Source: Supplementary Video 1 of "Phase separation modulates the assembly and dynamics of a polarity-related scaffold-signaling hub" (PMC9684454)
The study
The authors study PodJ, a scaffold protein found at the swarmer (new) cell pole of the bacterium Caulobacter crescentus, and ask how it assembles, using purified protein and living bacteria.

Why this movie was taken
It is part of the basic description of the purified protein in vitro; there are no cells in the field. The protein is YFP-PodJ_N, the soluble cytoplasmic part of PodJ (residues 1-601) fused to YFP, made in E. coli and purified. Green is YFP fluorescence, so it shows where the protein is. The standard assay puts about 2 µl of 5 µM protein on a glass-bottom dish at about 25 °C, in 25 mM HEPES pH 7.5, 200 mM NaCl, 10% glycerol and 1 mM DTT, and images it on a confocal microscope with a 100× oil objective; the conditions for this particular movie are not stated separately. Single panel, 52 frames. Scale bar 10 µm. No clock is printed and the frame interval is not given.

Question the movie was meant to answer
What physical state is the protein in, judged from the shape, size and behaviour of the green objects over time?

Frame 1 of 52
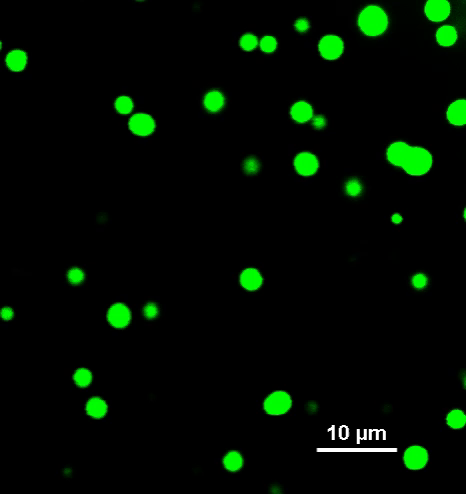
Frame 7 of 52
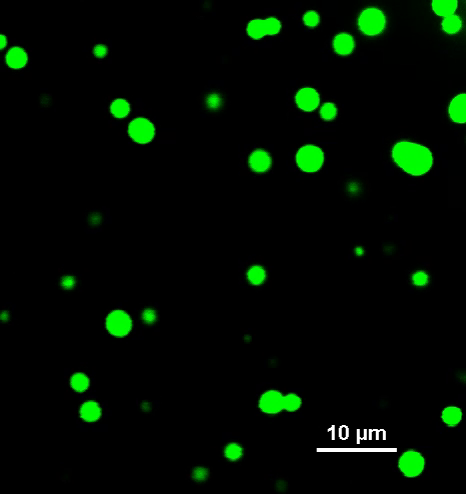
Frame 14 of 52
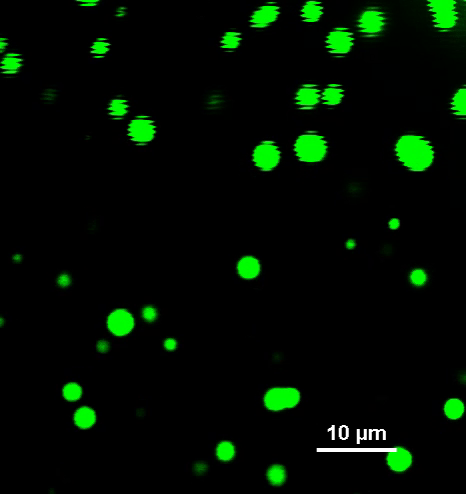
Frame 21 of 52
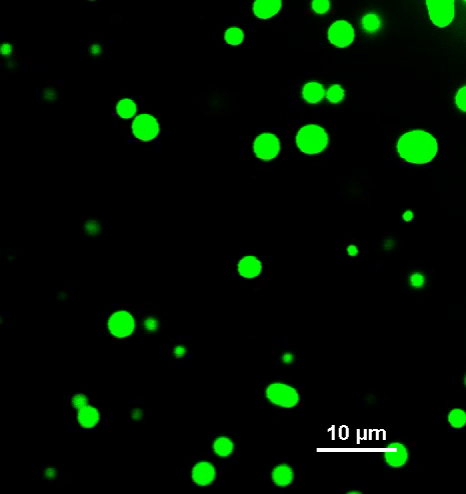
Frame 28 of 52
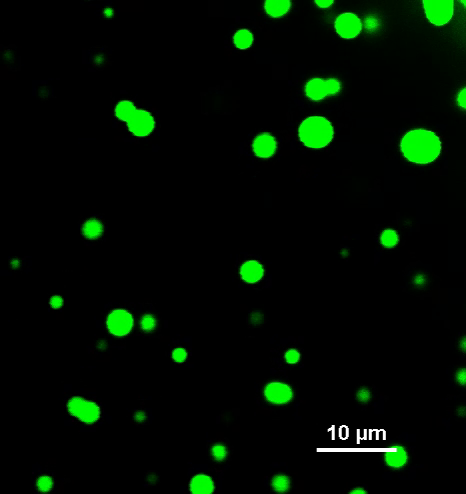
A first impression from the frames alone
A faded 3.9 µm droplet may be the missing parent of the broad top body, giving a three-droplet fusion with one partner out of plane. Seen: a large droplet (about 3.9 µm at frame 1) shrinks and blurs in place from about frame 7 to 28. A neighbour about 3.3 µm wide drifts onto its position by frames 30-31 and also takes in a small droplet of about 2.2 µm on its other side at frames 33-34. The product ends near 5.3 × 4.5 µm. By-eye volume bookkeeping (cubes of diameters): the two visible parents give about 46 and the product about 107. Adding the faded droplet (about 59) gives about 106, which nearly closes the budget. Inference: the faded droplet neither dissolved nor drifted away; it moved in depth and was absorbed from above or below. That would turn the unexplained gain in cross-section into hidden coalescence. Caveat: a 10% diameter error is about 30% in volume, and the product may be flattened or cut off-centre.

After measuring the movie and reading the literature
A drifting droplet is caught by a stuck one
In one event, a large PodJ droplet that appears to fade away never moves sideways and is probably stuck to a surface, and a drifting droplet that reaches it stops moving and grows, so the two may have joined partly out of the focal plane, though this movie cannot prove it.

What cannot be settled comes first. Without a z-stack, and with saturated droplets, this movie cannot show that a hidden droplet merged. Two tests went against rapid absorption: there is no separable step in area, and a blurred flank on the faded droplet's side persists after contact.

PodJ_N forms liquid droplets that drift and fuse. The first reader proposed that a large droplet fading near the top edge became the hidden third parent of a broad body. This is one event.

The fading is real: its section shrinks smoothly from 3.82 to 1.70 µm over frames 1-28. It also hardly moves, with jitter of 0.18 px, the lowest of 15 droplets in frames 1-10, where the next is 1.30. A free droplet moving in depth should also wander sideways. It was therefore probably attached to a surface and flattening or sinking out of the plane. That step is inference.

The mobile neighbour approaches, jumps about 4 px closer at frame 30 and stops. The resulting body has a centroid jitter of 0.30 px, lowest of 11 tracks, the next being 0.95. None of five other large bodies, most of them fusion products, was arrested. A check using only the lower edge, free of clipping at the top of the image, gives the same ranking but a smaller contrast: 0.55 px against 0.88-2.24, and part of the decline precedes contact. Attachment to the faded droplet, or to the same surface beside it, is likely; merging of the liquids is only somewhat more likely than not.

The volume argument is weak. The product has 2.4-2.8 times the volume of the two parents used and 1.2-1.3 times that of all three, against 0.98-1.19 in two control fusions. But a droplet with no visible partner gains 2.8-fold. The upper-left partner was blurred, and a separate edge droplet disappears at frames 33-34 just as the product enlarges. Those two could supply part or all of the gain.

Supplementary Video 2 has immobile droplets too, but the fading of one coincides with photobleaching, so it is not a repeat; no capture was seen in 2 of 2 other movies.

The paper shows a single two-droplet fusion, time-dependent disassembly that it distinguishes from wetting, and exclusion of glass-surface droplets from tracking. It does not describe this event. Wetting and pinning of protein droplets on glass are known (PMC10586374). What remains is one plausible instance of familiar surface physics, useful as a caution about single-plane sizes. Unsaturated z-stacks, or a repeat on a non-wetting coating, would decide it.

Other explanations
1. The faded droplet stays separate and the neighbour stuck to the same surface beside or over it. For: the flank outlives contact with no abrupt loss; no area step. Against: 4 px jump towards it at frame 30 and arrest within about 3 frames. 25%.

2. Dissolution of the faded droplet. For: the paper documents disassembly and says it differs from wetting; steady shrinkage with rising glow. Against: other large droplets hold or grow at the same time; does not explain immobility or arrest. 15% as the main story.

3. Extra volume from the blurred partner and the edge droplet, or parents cut off-centre. For: both exist; the edge droplet disappears at frames 33-34, exactly as the product enlarges; apparent gain of 2.82-fold without a visible partner. Against: does not explain arrest. As a contributor 55%; as the sole source of the gain 30%.

4. Free droplet moving in depth and absorbed (the first reader's wording). Against: peers of its size jitter 1.3-2.5 px, this one 0.2. 5-10%.

5. Whole-field focus drift. Against: others brighten or hold. Under 5%.

6. Arrest is an artefact of clipping at the top of the image. For: product bounding box reaches row 0-1 and the lower-edge contrast is smaller. Against: lower edge still quieter than all five controls. 10%.

Rivals overlap; percentages are not exclusive.

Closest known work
Nearest opened: PMC10586374 (passages read). Protein droplets wet and spread on common surfaces including glass, and contact pins them, measured in 3D. Same kind of behaviour, other proteins. Left as new: only a single instance in YFP-PodJ_N in which a mobile droplet stops on reaching a fading, immobile one.

PMC9684454 (opened): same protein and movie; reports two-droplet fusion, disassembly, and exclusion of glass-surface droplets; not this event.

PMC11480758 (opening of abstract only): condensate dewetting and surface tension. PMC4698694 (opening only): out-of-plane coalescence of water droplets by depth from defocus; related imaging problem. Five searches returned no PodJ case.

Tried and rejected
Volume sum as proof: a droplet with no visible partner shows as large a gain. Area step: none separable. Spreading skirt as proof of wetting: confounded by glow. Supplementary Video 2 as a repeat of fading: withdrawn, coincides with the bleach. Circle fits after frame 36: body no longer round, not used. Whole-field focus drift: rejected. Matching Fig. 2b's 60 s to frames: not attempted.

